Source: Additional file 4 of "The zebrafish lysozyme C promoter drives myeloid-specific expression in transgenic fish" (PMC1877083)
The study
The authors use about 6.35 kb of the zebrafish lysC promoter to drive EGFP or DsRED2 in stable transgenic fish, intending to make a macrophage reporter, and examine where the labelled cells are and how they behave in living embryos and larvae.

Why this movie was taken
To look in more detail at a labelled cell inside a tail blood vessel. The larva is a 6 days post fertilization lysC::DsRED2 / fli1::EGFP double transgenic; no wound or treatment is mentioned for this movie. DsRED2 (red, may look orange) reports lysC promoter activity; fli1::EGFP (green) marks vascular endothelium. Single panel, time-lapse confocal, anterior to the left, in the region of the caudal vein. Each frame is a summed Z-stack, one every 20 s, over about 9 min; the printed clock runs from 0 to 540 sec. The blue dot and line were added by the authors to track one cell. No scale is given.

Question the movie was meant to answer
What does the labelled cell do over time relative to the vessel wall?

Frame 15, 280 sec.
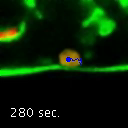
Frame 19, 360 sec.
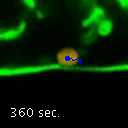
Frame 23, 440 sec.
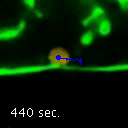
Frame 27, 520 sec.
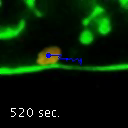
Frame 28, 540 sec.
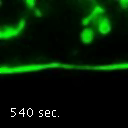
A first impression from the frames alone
A dim fli1::EGFP structure becomes a bright, rounded body at the lumenal edge of the plexus. Seen: a faint, blurred patch beside the plexus sharpens at about 360-380 s, is angular and elongated at 400 s, and is compact and rounded by 420-460 s. It stays there to 540 s, with a size approaching that of the tracked leukocyte and no clear lysC::DsRED2. Known: the caudal vein plexus houses blood stem and progenitor cells at larval stages, and endothelium can remodel around them. Inference: this could be a fli1-positive progenitor or thrombocyte squeezing into the lumen and rounding up, an endothelial cell rounding, or a process turning into the imaged depth. The order from elongated to rounded resembles a cell coming through or off the wall, more than a simple focus change, because the neighbouring plexus stays steady.

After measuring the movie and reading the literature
A green body appears beside a tail vein
In one young zebrafish's tail vein, a blurry green patch on the vessel network sharpened in about a minute and a half into a rounded body that stayed, but the movie cannot say whether a cell pushed into the vessel or simply moved into the imaged depth.

This rests on 1 event in 1 larva, and the deciding test, single Z slices with nuclear and blood-lineage markers, cannot be run on a summed movie. A test that could be run came out partly against a local event: as the body brightens in frames 18-24, the stem, upper-left vessel and left wall, flat until then, begin to dim.

What is seen is clear. The tail vein is bordered by green endothelial structures: a stem, a knob and, below them, a faint haze that holds one place from about frame 8. Between frames 18 and 23 the haze becomes a distinct body: mean green goes from 44 +/- 3.5 to about 130, the only strong lasting gain in the field. A strand appears in the notch at frame 19, an angular tip at 20-21, then a compact body with eccentricity falling from 0.84 to 0.46 at frame 27. It has no clear DsRED2. The first reader's sequence is therefore right.

The reasoning from it is not. The reader preferred a cell coming through the wall because the neighbouring plexus stays steady. Its positions are steady, but its brightness is not: the knob loses about a third of its area by frame 21 and several structures dim. In a summed stack a depth shift could do this, and the haze was already at the site. The body is about 40-50% of the leukocyte's area, not nearly equal.

Depth drift alone is not a full account either. The body's centroid moves by 1 px or more in 5 of 7 frame intervals while all plexus reference boxes move 0.25 px or less, and only this one structure brightens. I infer a soft or tethered fli1-positive body moving locally into the imaged depth (about 0.5), closely followed by tissue depth shift alone (about 0.35). A blood cell arriving or crossing remains possible (about 0.12): 2 dim green bodies are seen in the lumen, but progenitors here are reported to have lost another vascular reporter by 5 dpf. Identity, position in depth and detachment are untested.

The paper does not mention this body; it uses the movie only for the rolling leukocyte. Its three wound movies are one recording, where focus and brightness changes prevent a repeat test. Remodelling of this plexus with folds, pillars and migrating endothelial cells is well described at earlier stages. The event is real in the pixels, probably ordinary, and its cause is unresolved.

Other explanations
(a) Depth shift or deformation of the tissue alone, with the body entering one side of the imaged slab as other structures leave it: about 0.35, raised after the synchrony test. For: haze at the same site beforehand; stem, upper-left vessel and left wall begin to dim as the body rises; ventral wall rises about 3 px. Against: the body moves by 1 px or more in 5 of 7 intervals with the neighbours still; only 1 structure brightens; left vessel is flat in frames 18-24.
(b) A circulating or perivascular fli1-positive blood cell arriving or crossing into the lumen: about 0.12. For: 2 other dim green bodies are seen in the lumen: one in frame 21 only (51 against 3-10 in all other frames), one on the left near the wall, strongest in frames 10-15. Against: haze was there for minutes beforehand; the body is much brighter; tail blood progenitors are reported no longer green with a kdrl vascular reporter at 5 dpf (PMC11986847), though that is kdrl, not fli1.
(c) Transfer of material from the shrinking knob: about 0.03. For: body plus knob signal stays at 59,100-65,900 in frames 16-27 (54,800 at 28). Against: the knob had been losing signal since early in the movie, at -1.6% per frame before and -2.6% during the body's rise, with no step matching the body.
(d) Display, splice or leukocyte bleed-through: excluded. No clear red, 1 local event, continuous intermediate frames.

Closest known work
Nearest opened: PMC10706262 (passages): time-lapse fli1a:EGFP of the caudal vein plexus; folds and pillars form, persist and vanish. Same: reporter, bed, green structures in or beside the lumen. Differs: tracked at 28-48 hpf, 10 min steps, pillars 1.7 um wide, Z data. Left as new: only one minute-scale appearance of a cell-sized green body at 6 dpf, cause unknown.
PMC8318303 (opened, passages): endothelial nuclei migrate and cytoplasm retracts in caudal vein pruning. Differs: 44-72 hpf, hours.
PMC11986847 (opened, passages): at 5 dpf tail blood progenitors no longer carry kdrl:eGFP. Weakens the progenitor reading; different reporter.
PMC9524573 (opened, passages): progenitors lodge in this plexus and contact macrophages. Same niche; runx1 reporter.
PMC6026200 (abstract only): fli1a:eGFP plexus remodelling. PMC11136496 (abstract only): cells emerging from the aortic floor, different vessel.

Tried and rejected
Splice, display or DsRED2 bleed-through. In-plane drift: static plexus patch registers within 0.5 px. My first view that the body's rise is not synchronous with other changes: rejected in part, since 3 of 6 reference regions begin dimming in that window, the knob dims faster, and the left vessel and right wall do not. Transfer from the knob. Repeat search in S7: confounded by focus and gain. First boxes for the dim lumen bodies landed on the wall or leukocyte; redone in a check. Knob watershed failed in frames 4-6 and 8 and stopped after 21; those values are not used.

